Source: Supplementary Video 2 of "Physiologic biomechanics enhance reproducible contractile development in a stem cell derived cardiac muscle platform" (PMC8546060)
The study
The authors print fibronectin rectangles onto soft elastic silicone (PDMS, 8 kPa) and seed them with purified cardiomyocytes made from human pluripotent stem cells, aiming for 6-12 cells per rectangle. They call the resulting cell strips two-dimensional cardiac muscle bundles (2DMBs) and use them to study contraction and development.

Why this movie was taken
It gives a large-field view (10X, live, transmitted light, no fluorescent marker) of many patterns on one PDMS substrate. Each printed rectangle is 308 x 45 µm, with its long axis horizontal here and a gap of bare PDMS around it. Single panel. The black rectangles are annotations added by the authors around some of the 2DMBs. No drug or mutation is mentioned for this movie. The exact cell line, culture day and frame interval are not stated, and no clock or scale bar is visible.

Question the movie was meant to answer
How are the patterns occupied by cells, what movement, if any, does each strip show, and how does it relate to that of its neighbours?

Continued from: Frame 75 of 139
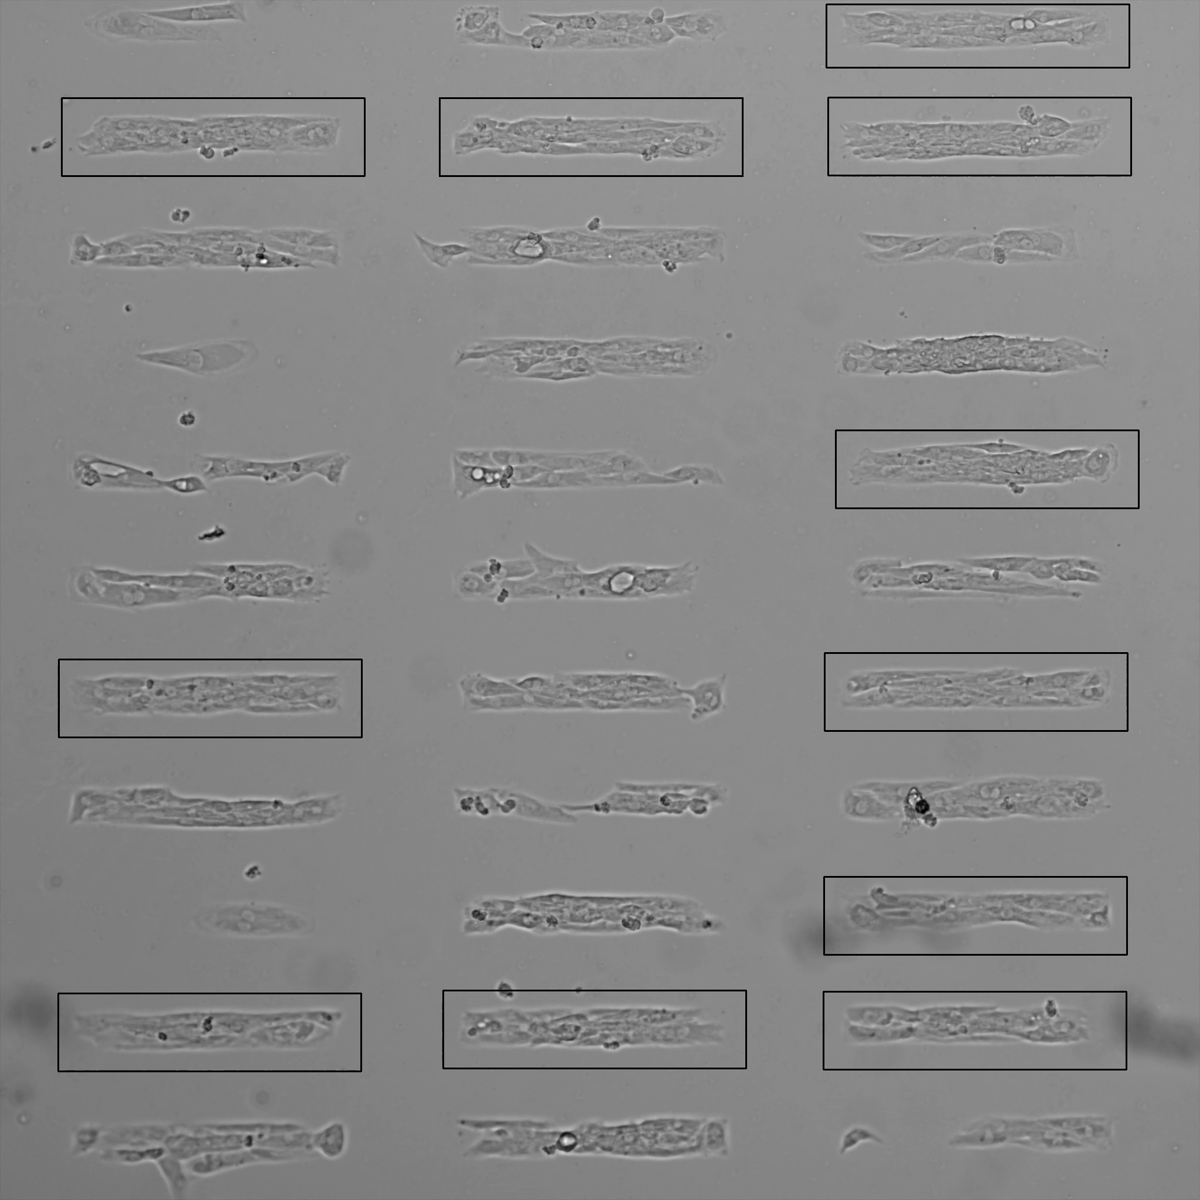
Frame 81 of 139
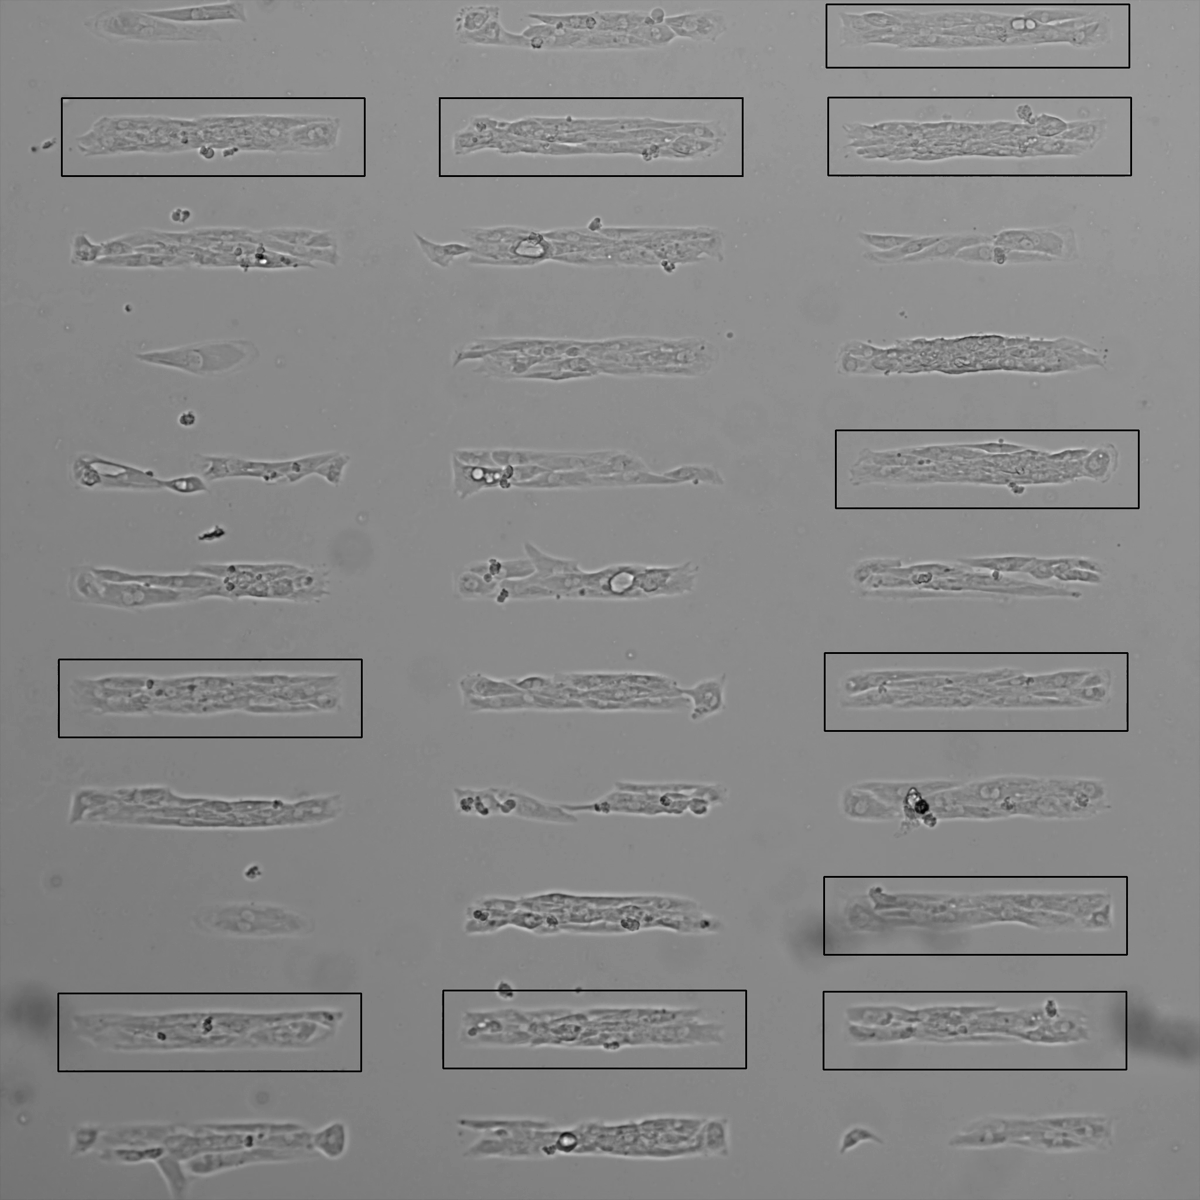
The lower boxed strip in the left column begins to relax after completing the shortening seen in the previous interval. Its two ends move outward while the dark bodies near its middle stay almost in place, as expected when crossbridges detach along the cell chain and the silicone recoils toward rest. It is about halfway back at the end. The lone cell just above does not move, so the strip's beat does not stretch or trigger it.

In the right column, the top boxed strip finishes re-extending after its contraction. The boxed strip directly beneath it goes the other way, shortening at both ends and drawing the dark body on its upper edge toward the strip's middle. This adjacent pair was out of phase before as well; the lower strip's contractions begin about 51 frames apart and the upper one's about 49, so the two do not share a common rate.

The crowded middle-column strip starts a new contraction near frame 79, and the middle strip with the large vacuole shortens too. The densely packed strip rests, long and smooth. Occupancy is unchanged.

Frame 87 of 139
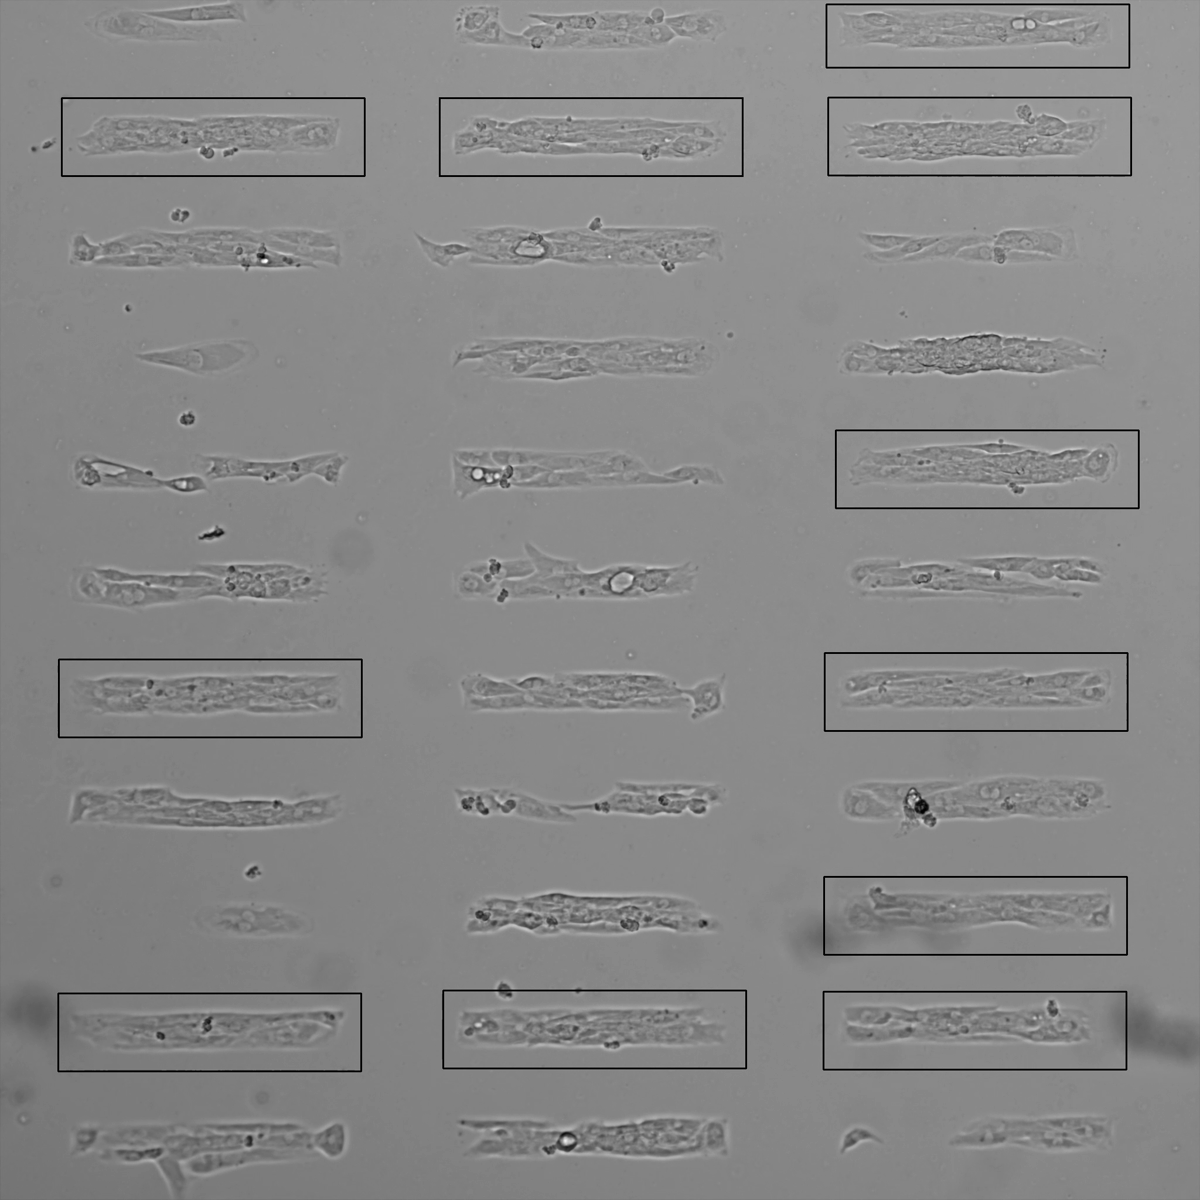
The densely packed strip in the right column contracts again. From about frame 83 its smooth margins become sharply notched, its interior gains contrast, and both tips draw in. Its previous contraction began 47 frames earlier, so this is a regular beat in which coupled cells shorten and buckle or thicken their margins as crossbridges pull. The boxed strip below stays at rest, and the sparsely filled strip above starts a slower shortening only as the interval ends, so the activation again stays within its own pattern.

The lone cell low in the left column also begins to shorten, near frame 84, its interior turning grainy again; about 77 frames separate the two onsets, so it beats by itself but slowly. The two cell groups joined by a thin process contract together for a third time.

Other strips relax. The right column's lowest boxed strip moves its attached dark body outward, the lower boxed strip in the left column returns to rest, and the middle column's lower boxed strip re-extends. Occupancy is unchanged.

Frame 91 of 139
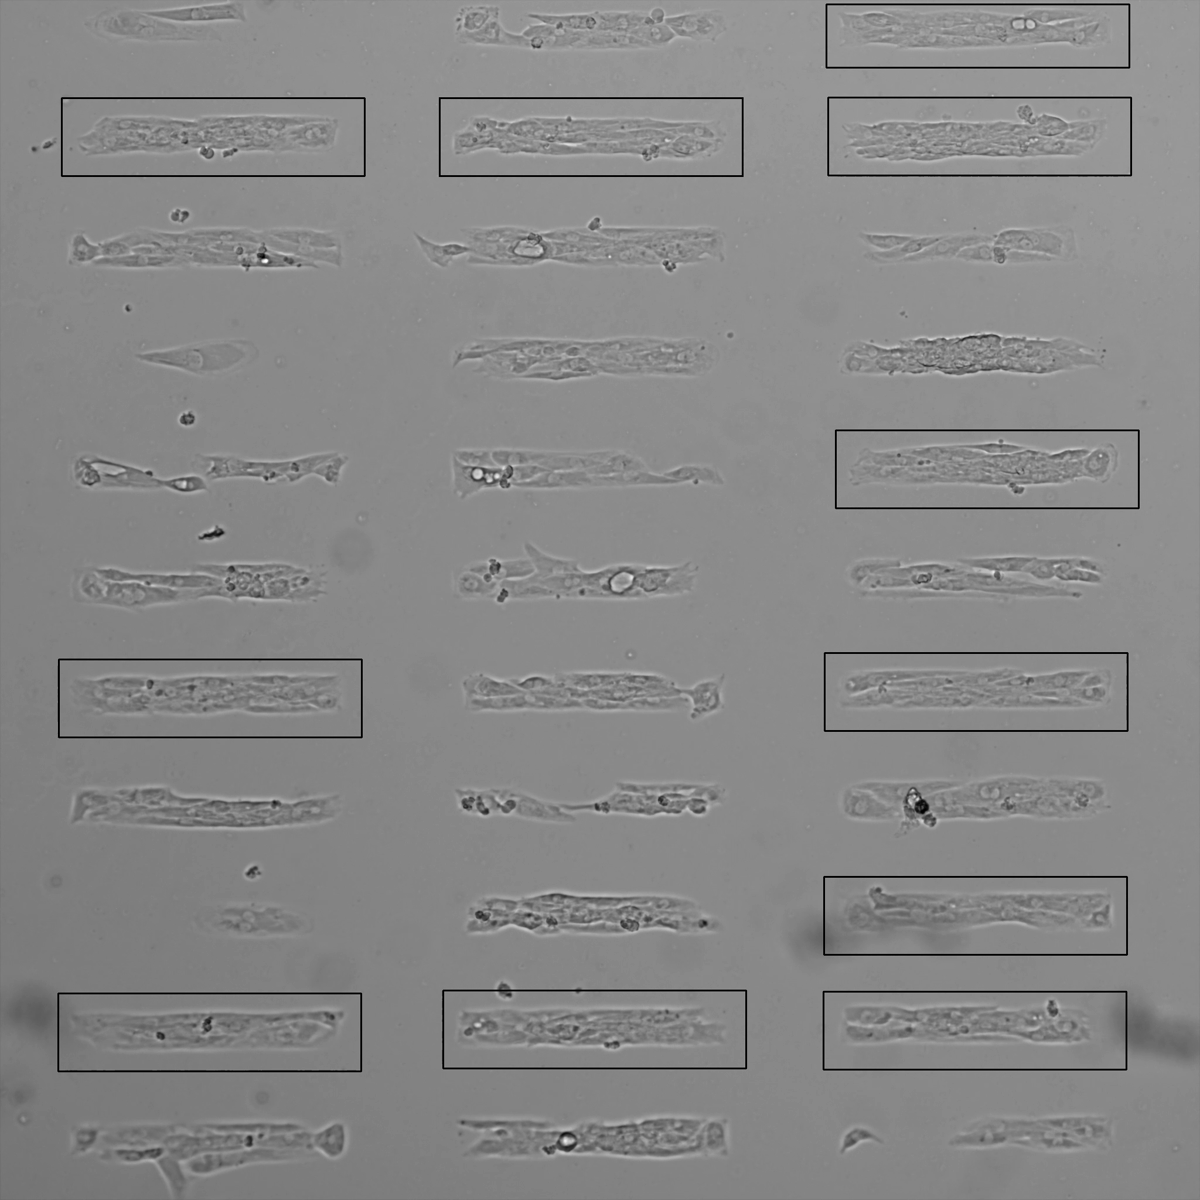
The densely packed strip in the right column continues to shorten. Its notched margins and high-contrast interior persist while both tips move slightly further inward, reaching almost full shortening, so calcium is probably still high enough to keep crossbridges pulling. As in its previous beat, texture and length change together. The boxed strip below holds at rest. The sparsely filled strip above is shortening too, but it started later and moves more slowly, so the overlap is not evidence of a shared trigger.

Elsewhere, the middle strip with the large clear vacuole relaxes, its pointed end and the dark bodies near its far end moving outward. The upper left boxed strip contracts at both ends, while the strip beneath it has just returned to rest. The lone cell low in the left column keeps shortening without any contact. The two groups joined by a thin process reach full shortening together near frame 91. The left column thus holds strips at rest, shortening and relaxing at the same moment. Occupancy is unchanged.

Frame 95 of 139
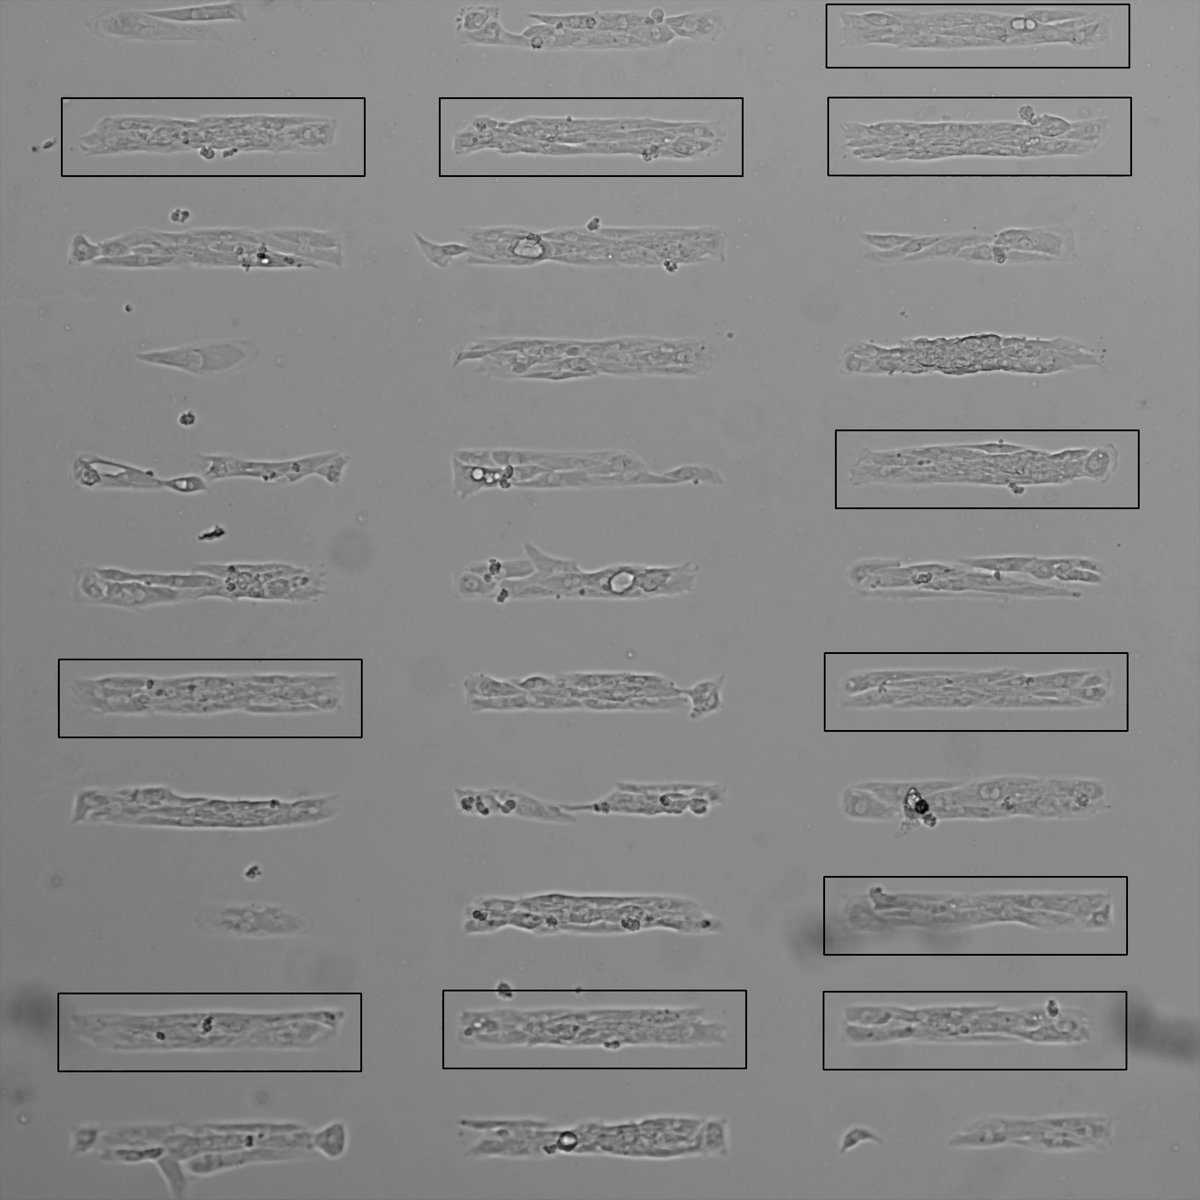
The crowded middle-column strip level with the lone cell is relaxing. Its end dark bodies drift apart while those nearer the middle barely move, so displacement grows toward the ends. That gradient fits cells lengthening all along the strip as calcium is cleared, crossbridges detach and the silicone recoils; stage drift would move every body the same way. It completed one relaxation earlier and began contracting again near frame 79, so this is its second full beat, about 53 frames after the first.

The lone cell beside it does the opposite and draws in to its shortest, which makes mechanical or electrical triggering between the two unlikely. In the right column, the second boxed strip from the top also re-extends, the dark body on its upper edge moving outward with the nearer end. The boxed strip above it holds still, while the sparsely filled one below goes on shortening. The densely packed strip is at the peak of its contraction. The upper left boxed strip nears full shortening as the one beneath it rests. Occupancy is unchanged.

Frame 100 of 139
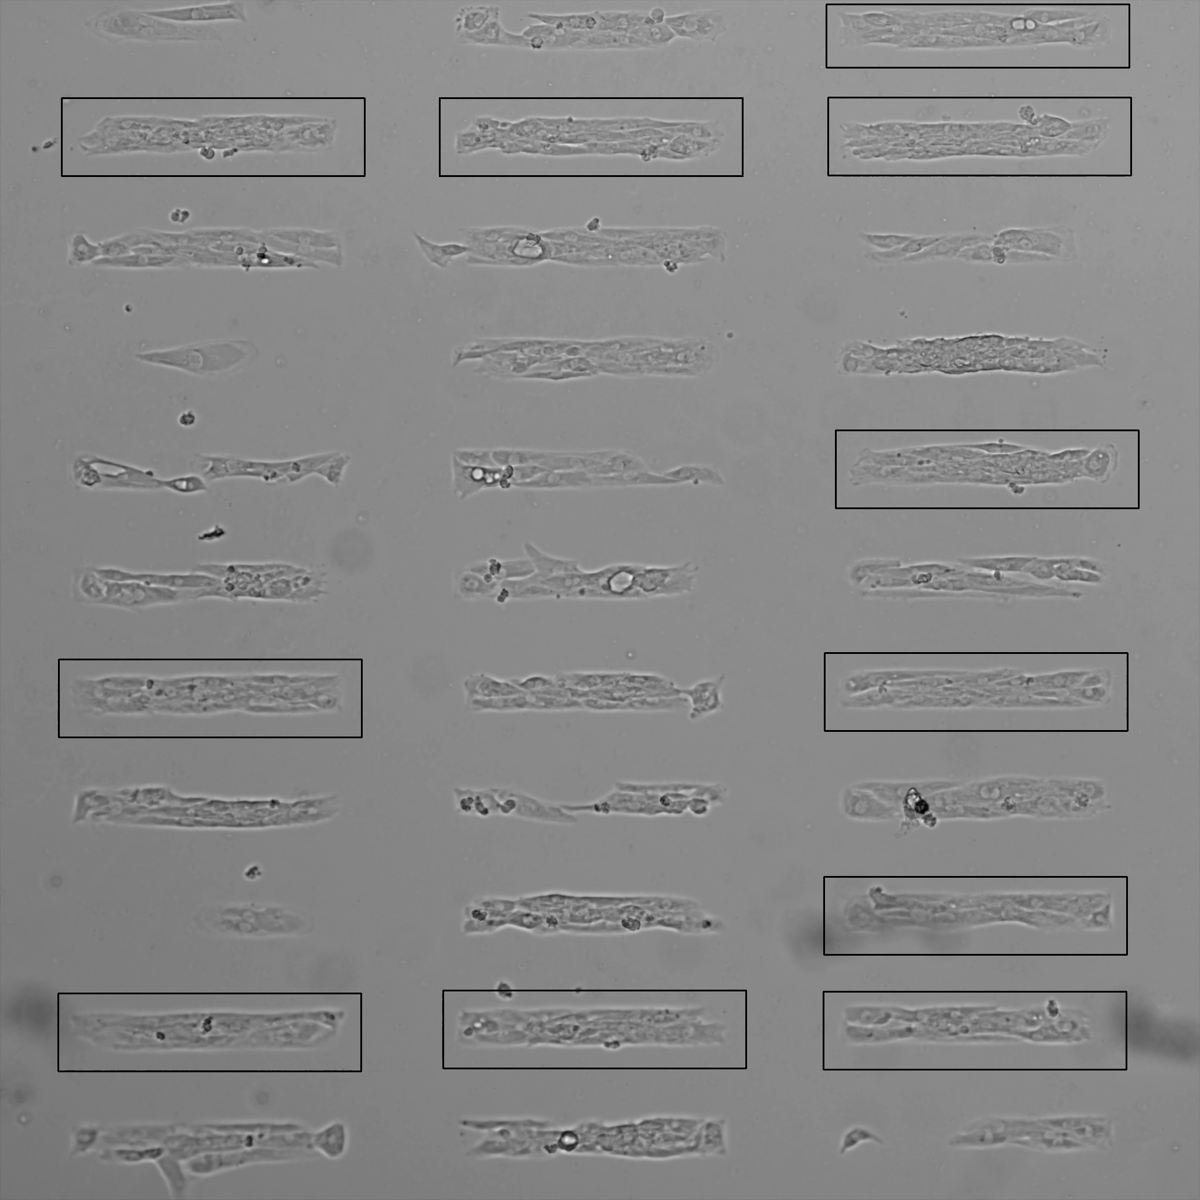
The densely packed right-column strip relaxes, completing its beat. Its notched margins smooth and both tips move outward within about six frames, so falling calcium releases the crossbridges and the silicone recoils, as in its previous release. The sparsely filled strip above instead reaches its greatest shortening, and the boxed strip below remains at rest, so the three neighbours again differ.

Several other strips pull at the same time. The boxed strip in the upper middle column contracts strongly from about frame 96, the bottom middle strip completes a shortening, and the upper left boxed strip and the unboxed strip below the left mid-height box reach their shortest. The crowded middle-column strip, now at its diastolic length, holds still beside the lone cell, which starts to re-extend from its own contraction. The two groups joined by a thin process finish relaxing together. With contraction, hold and release all present within five frames, the field as a whole has no common systole or diastole. Occupancy is unchanged.

